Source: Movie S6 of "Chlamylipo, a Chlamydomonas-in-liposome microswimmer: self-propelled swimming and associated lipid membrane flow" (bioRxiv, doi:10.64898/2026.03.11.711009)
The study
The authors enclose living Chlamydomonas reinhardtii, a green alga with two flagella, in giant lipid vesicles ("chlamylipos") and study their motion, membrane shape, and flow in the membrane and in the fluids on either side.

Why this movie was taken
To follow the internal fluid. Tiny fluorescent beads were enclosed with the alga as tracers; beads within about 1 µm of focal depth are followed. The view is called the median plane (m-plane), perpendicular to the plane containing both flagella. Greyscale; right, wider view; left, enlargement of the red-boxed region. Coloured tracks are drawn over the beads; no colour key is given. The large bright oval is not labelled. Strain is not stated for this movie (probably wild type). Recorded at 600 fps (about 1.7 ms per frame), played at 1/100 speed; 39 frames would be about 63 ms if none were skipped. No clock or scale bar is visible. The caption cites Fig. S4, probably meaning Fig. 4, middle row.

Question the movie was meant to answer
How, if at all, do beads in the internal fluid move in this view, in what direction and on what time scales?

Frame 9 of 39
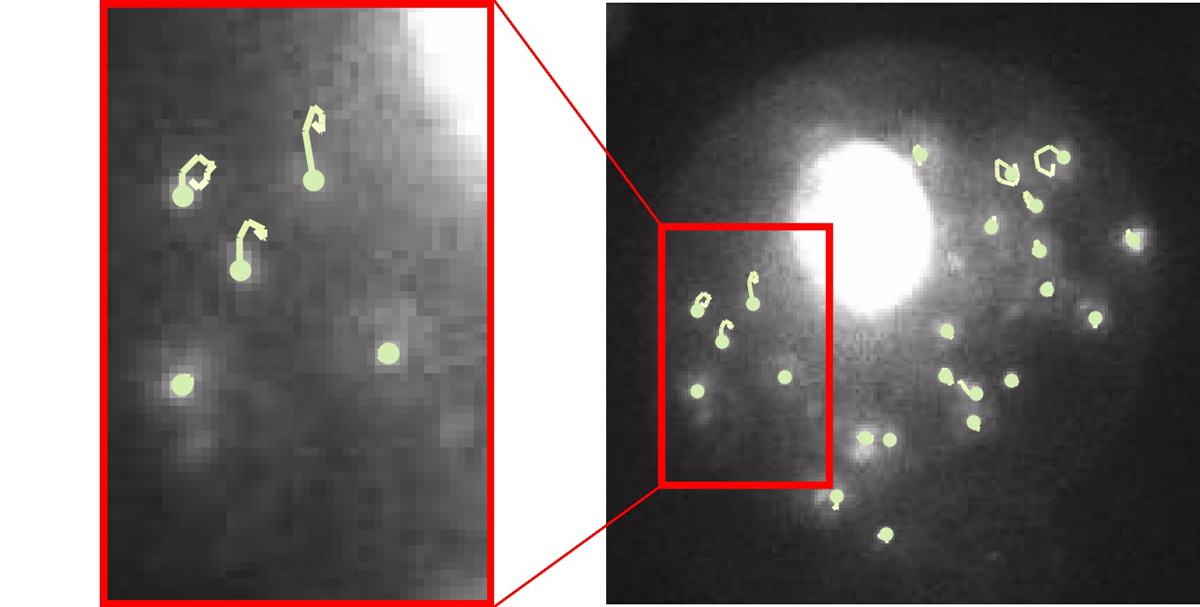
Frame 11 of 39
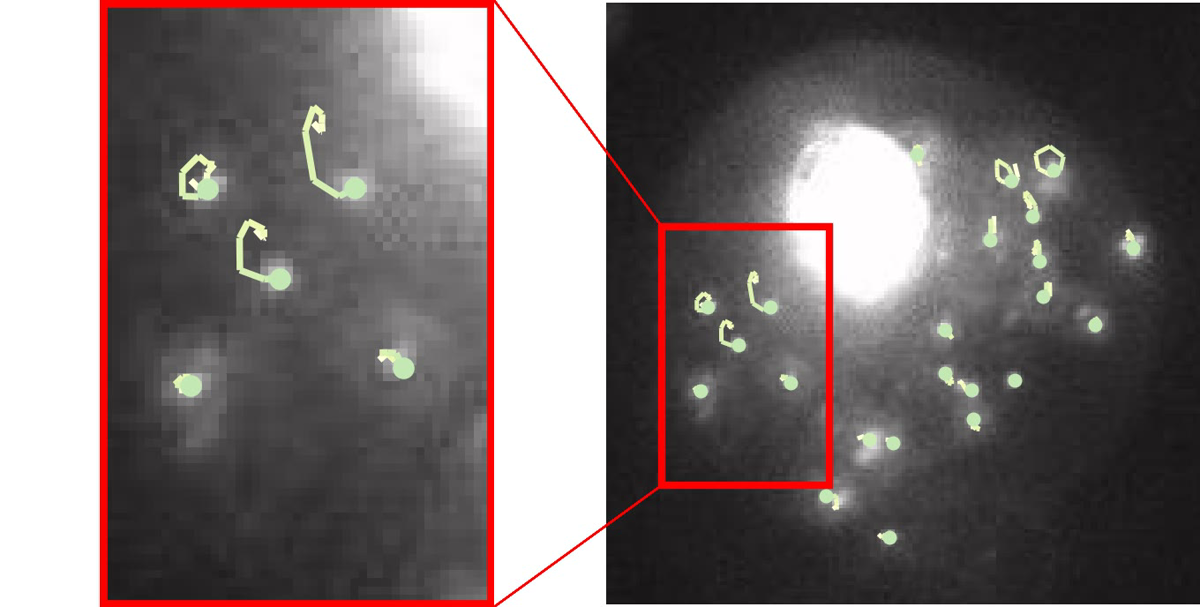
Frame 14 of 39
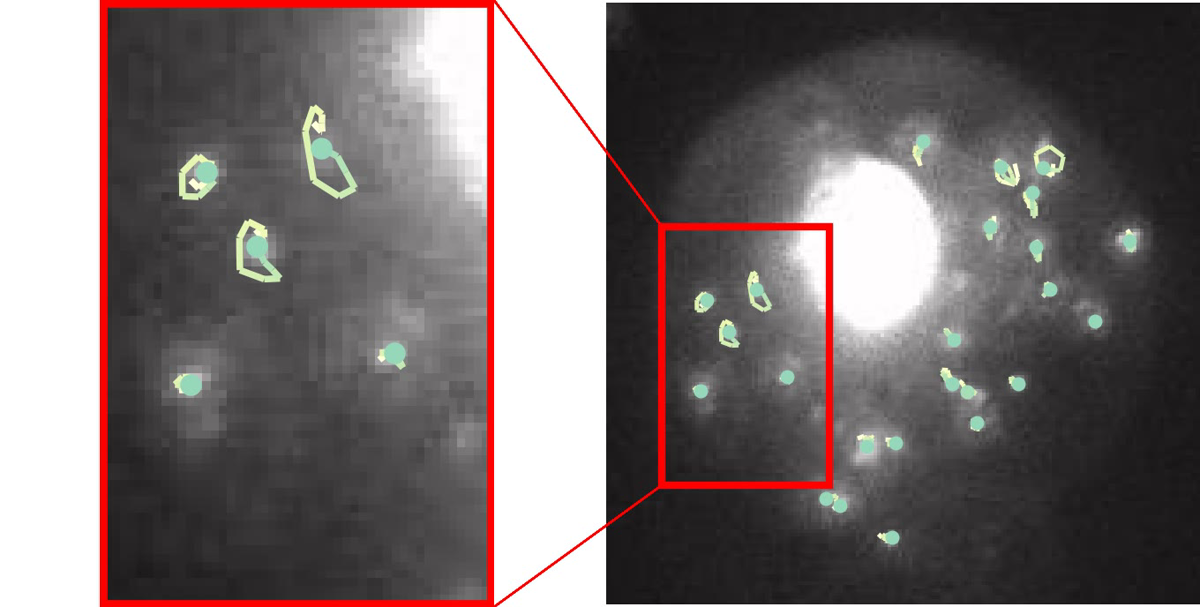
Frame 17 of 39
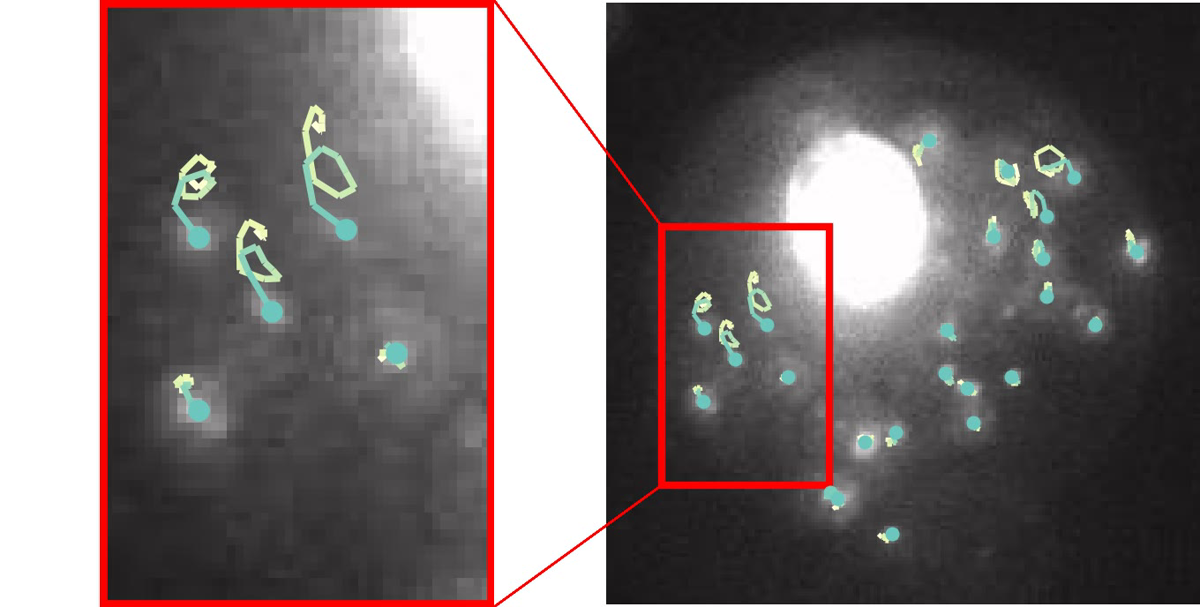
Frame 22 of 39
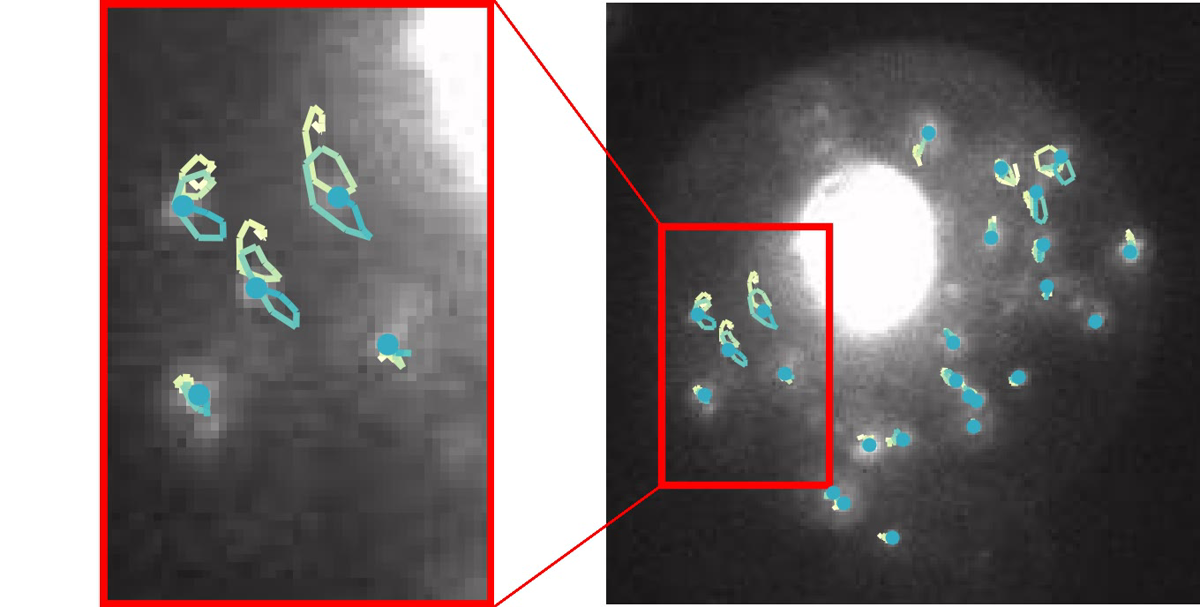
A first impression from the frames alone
Net bead drift grows and spreads outward while the beat rhythm stays constant. Frames: the outermost boxed bead nearly closes its loop in the first two cycles, then leaves it at frames 16-18 and slips backward each beat. The boxed bead nearest the cell drifts early and then almost stops. The bead beside the leading end on the open flank moves forward instead. Retreats still begin about 7.7 frames apart. A steady stroke in a fixed orientation should give nearly the same net flow each cycle at low Reynolds number, apart from beads moving to new places. Inference: the flow pattern is turning or the two flagella are changing their relative stroke, so a time-averaged flow map would blend different states.

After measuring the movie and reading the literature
Inner-fluid drift reverses while beat stays steady
In one vesicle, the net bead drift per flagellar beat on one flank swells, fades and then reverses within about 130 ms while the beat rhythm stays fixed; the alga's rolling is the likely but unmeasured cause, and the paper already gives it.

A swimming Chlamydomonas rolls about its long axis, so a fixed optical section should see its flow pattern from changing angles. Movie S6 is best read as one passage of that turning pattern, but the test that would prove it, drift against measured roll angle, could not be run: neither roll nor flagella are visible. Everything below concerns one vesicle.

What is seen is a steady beat with changing net drift. The cell body oscillates every 7.70 frames with nearly constant amplitude. In the boxed flank the inner bead slips backward by 6.4, 5.3, 1.9 and then -1.0 pixels between successive beats; the outer bead by 1.9, 5.6, 5.5 and 3.7. The reader's 'grows' is half right: drift is falling in four of five boxed beads by the last interval. The bead beside the leading end moves forward in all four intervals.

In Movie S7, the next 67 ms, all five boxed beads and 22 of 24 tracks move forward in the last interval. At places matched within 3 pixels, axial drift changed sign between the movies in 15 of 16 comparisons. These share four beads and depth is unknown, yet simple movement through a steady field does not predict this.

The one-second Movie S8 contains S6. There the left flank alternates six times at 6.45 Hz (p = 0.02 against correlated noise), and subtracting vesicle motion changes little. Three results weaken the case. One of the six backward peaks is almost nil. The right flank turns backward in only three of five peaks, and its periodicity is not distinguishable from noise (p = 0.15). Both flanks drift forward on average. An apparent lag between flanks held in only three of six peaks and is withdrawn.

So a changing drift is shown for the boxed flank; its cause is inferred. Roll remains most likely, about 75%. Tilt or precession probably contributes, and a change in the relative stroke of the two flagella is untested. The outward delay among five beads cannot be assigned: no two different boxed beads met at one place at different beats within S6.

The paper already says that the drift alternates because of rotation, and Fig. 4 plots these tracks backward then forward. The nearest independent paper opened, PMC8758135, computes flow only while the beat plane is in view, for the same reason. What is left is the per-beat course in this clip and a slow rate of about 6.4 Hz rather than approximately 4 Hz. In another vesicle, external movie S11 gives 2.8-2.9 Hz axially and 4.3-4.4 Hz sideways, so the difference may be variation between cells. The finding is real on one flank and largely ordinary.

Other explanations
1. Beads moving through a steady field: disfavoured as main cause (about 5%) by 15 of 16 sign changes at matched places; depth was not measured, so differing depth remains a loophole. 2. Tilt or precession of the cell instead of, or with, roll: about 12% as main cause; the cell centroid wanders by tens of pixels, the paper states precession, and it could explain the uneven flanks. 3. Changed relative stroke of the two flagella (the reader's second option): about 7%; untested because flagella are unresolved; steady period and body amplitude do not exclude opposite changes in the two. 4. Vesicle translation, stage or splice artefact (about 1%): rim motion at most 0.65 px/beat, crop offset fixed within about 2 px. 5. Track quantisation: about 1 px; cannot make +6 to -6 px/beat but limits weak-bead claims.

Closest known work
PMC13333194 (opened), the published source paper: same experiment, same rotation explanation. Left as new: only the per-beat course and bead timing in this one clip. PMC8758135 (opened): tracers around Chlamydomonas in a 30 um chamber; the beat plane leaves the image plane at about 90-180 ms as the cell rolls, and flow is computed only while it is in plane. Same warning about mixing orientations; no vesicle. PMC7617974 (opened): free cells roll at 1-2 Hz from a non-planar beat; passages read contain no bead flow in vesicles. PMC9407364 (listing only): bacteria in vesicles.

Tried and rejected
Flank lag of about 25-30 ms: withdrawn, 3 of 6 peaks only. Right-flank periodicity as independent support: withdrawn, p = 0.15. Consecutive-frame flank estimator in S8: too small in the S6 window and beat peaks near 72 Hz, probably mislinked large strokes; replaced by comparison one beat apart, which gives the S6-to-S7 sign change (+2.3, -2.0) but smaller values than the fastest overlay tracks. A first linker lost boxed beads; a first dot extractor merged dots with tails; a colour-search version returned nothing. Rim fit on overlay frames unstable. S11 beat estimate rough, 39-51 Hz.

